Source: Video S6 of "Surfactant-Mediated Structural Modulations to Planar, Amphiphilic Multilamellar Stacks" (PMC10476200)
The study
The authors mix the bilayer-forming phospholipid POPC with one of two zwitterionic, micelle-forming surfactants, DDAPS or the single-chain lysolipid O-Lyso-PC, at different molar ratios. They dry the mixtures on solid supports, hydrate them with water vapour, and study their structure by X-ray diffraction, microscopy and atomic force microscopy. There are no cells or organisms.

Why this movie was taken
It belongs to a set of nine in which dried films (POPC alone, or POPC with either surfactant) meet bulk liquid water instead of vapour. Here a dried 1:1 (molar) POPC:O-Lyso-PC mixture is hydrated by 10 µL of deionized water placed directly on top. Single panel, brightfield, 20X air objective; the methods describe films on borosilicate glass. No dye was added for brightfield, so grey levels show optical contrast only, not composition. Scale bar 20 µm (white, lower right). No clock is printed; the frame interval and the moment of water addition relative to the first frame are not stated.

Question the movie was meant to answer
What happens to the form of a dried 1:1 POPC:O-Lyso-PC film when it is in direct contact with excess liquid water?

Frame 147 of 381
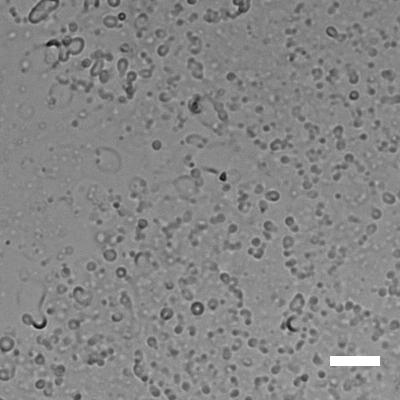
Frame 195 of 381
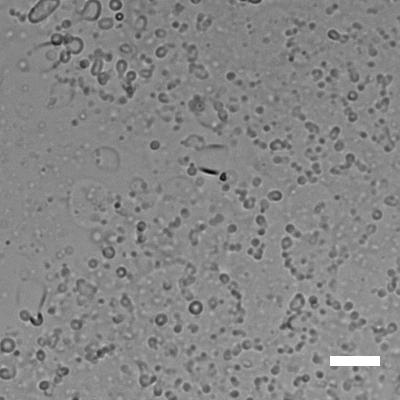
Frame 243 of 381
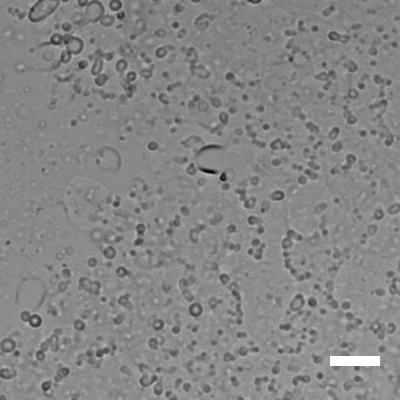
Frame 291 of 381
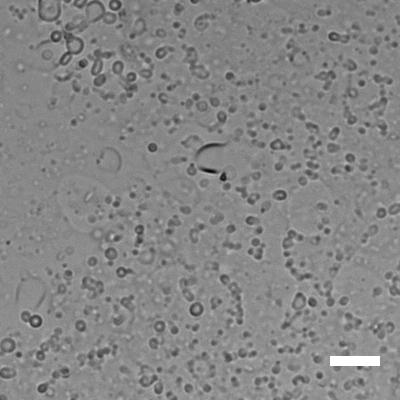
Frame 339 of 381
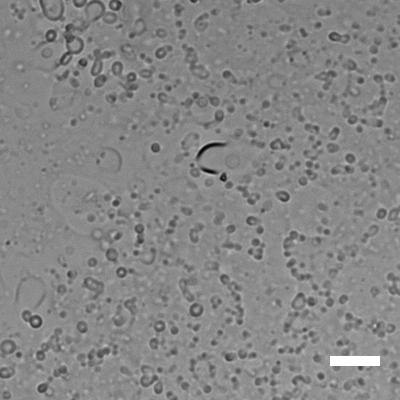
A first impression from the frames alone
Two separate rods become one strongly contrasted C-shaped rim that thickens but never visibly closes. Frames: a rod beside the particle darkens by frame 195. A faint thread about 10 µm across the patch shortens and darkens into a second rod, and by about frame 227 a curved edge joins them. The upper arm keeps thickening until about frame 365 while the particle-side arm holds. The rim ends darker than almost any other membrane in view. Known: hydrated lamellae can lift, fold and store excess membrane. Inference: membrane gathers at the pinned edge of a water-filled blister, or a wall slowly turns edge-on. The late, one-sided growth while neighbours rest is unexplained and suggests local lipid transport or local inflow of water.

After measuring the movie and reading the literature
Faint membrane pocket slowly gains a dark edge
After water reaches a dried lipid and lysolipid film, one large, nearly invisible membrane pocket beside a fixed particle gains a very dark C-shaped edge, its upper arm in two separate bursts, while most neighbouring objects hold steady; the imaging cannot tell whether membrane collects there or the wall just tilts.

The deciding test, a dyed z-stack, cannot be run here, so the cause stays open. What follows concerns one rim in one movie.

When water reaches this dried film of phospholipid and lysolipid, the sheets break into hundreds of small bodies and a few large, almost invisible pockets. Beside a fixed particle, two rods form on the outline of one such patch. The lower grows from a thread already present by frame 94 and its darkness levels off near frame 190. The upper then darkens and lengthens in two bouts, frames 180-262 and 302-345, with a standstill between.

The rise is local. The particle stays constant, and 0 of 252 other objects in equal windows rose as much, although 2 of 252 did at a stricter threshold. The first reader's wording needs changing: the rim does not visibly thicken, its width staying at 1.4-1.5 µm, and the arms join only faintly. Both reach pure black, so peak plateaus are partly a display limit.

I read the C as part of the outline of a larger pocket. The clear patch continues to its right and is smoother than at least 98% of random ovals. Bright fringes are stronger outside both arms, and the upper arm moves slightly outward. The right edge was not found, so closure is inferred.

A wall turning steep, a height change and a build-up of layers would look alike here. One neighbouring oval has one-sided arcs that swap sides, which suits shape change. In pure phospholipid one edge pinned at debris fades and recovers, but the whole field's contrast dips slightly then too and the edge moves, so this is only suggestive. For gathering, two of two neighbouring crescents that I followed became compact rings; two more arcs were not followed. The upper arm never falls back, which also suits gathering.

No other opened movie, of five, shows two rods becoming a C. The paper says these mixtures dissolve in bulk water and shows before and after pictures of this field without the rim. The nearest paper I opened describes pockets swelling while attached to a lipid reservoir on beads. What remains new is the look and timing of a single rim, which I score low. Dyed lipid with a z-stack would settle whether membrane gathers or merely tilts.

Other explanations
1) Membrane gathering (extra layers or a rolled edge), 0.4. For: a large lasting rise beyond 252 of 252 controls; beyond the two arms, tracking finds 4 other dark thin arcs in frames 120-376, of which 2 were followed in images and both became compact rings, at about 207-218 and 185-196. The other 2 were not followed. Against: no widening; 2 of 252 controls match the rise at the stricter threshold.
2) Local height change through focus, included in the 0.5 for shape or height. For: the focus excursion at 99-118 strongly alters contrast, and the stated NA 0.25 implies several µm of depth by calculation. Against: the particle and lower arm hold while the upper arm doubles.
3) Global refocus, exposure or rescaling, under 0.05: rejected by the particle and controls.
4) Clipping: limits peak values but not the two-bout rise in integrated darkness.
5) Two unrelated rods, 0.1. Against: shared smooth outline and outside fringes. For: the faint join.

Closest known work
Nearest opened: PMC6510758 (passages): giant bilayers swell from lamellae by gentle hydration and stay attached to a membrane reservoir that supplies growth. Same: attached pocket swelling from lamellae. Different: silica beads, mostly sugar solution, no lysolipid, no darkening rim; on flat surfaces those films gave only small multilamellar structures. Left as new: only the appearance and two-bout timing of one rim.
Abstract openings only: PMC5102442 (pinning sites in supported double bilayers, rupture modelling); PMC10400704 (super-swelling of bilayer stacks); PMC10035035 (detergent solubilization pathways, bulk methods).
PMC10476200 (opened): source, not described. None of 7 searches returned two rods becoming a C.

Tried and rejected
Global focus or exposure change: rejected. Drift or repeated frames: rejected up to 378. Visible thickening: rejected. Dark join: rejected. Clean right edge: not found by radial profile. Unmatched object windows replaced by matched ones. My first particle tracker wandered onto a neighbour; fixed windows used instead. S1 as a clean proof of reversible contrast: downgraded after its focus check. The arc counter misses weak arcs and counts film borders in S1 and S7; it does find this C.

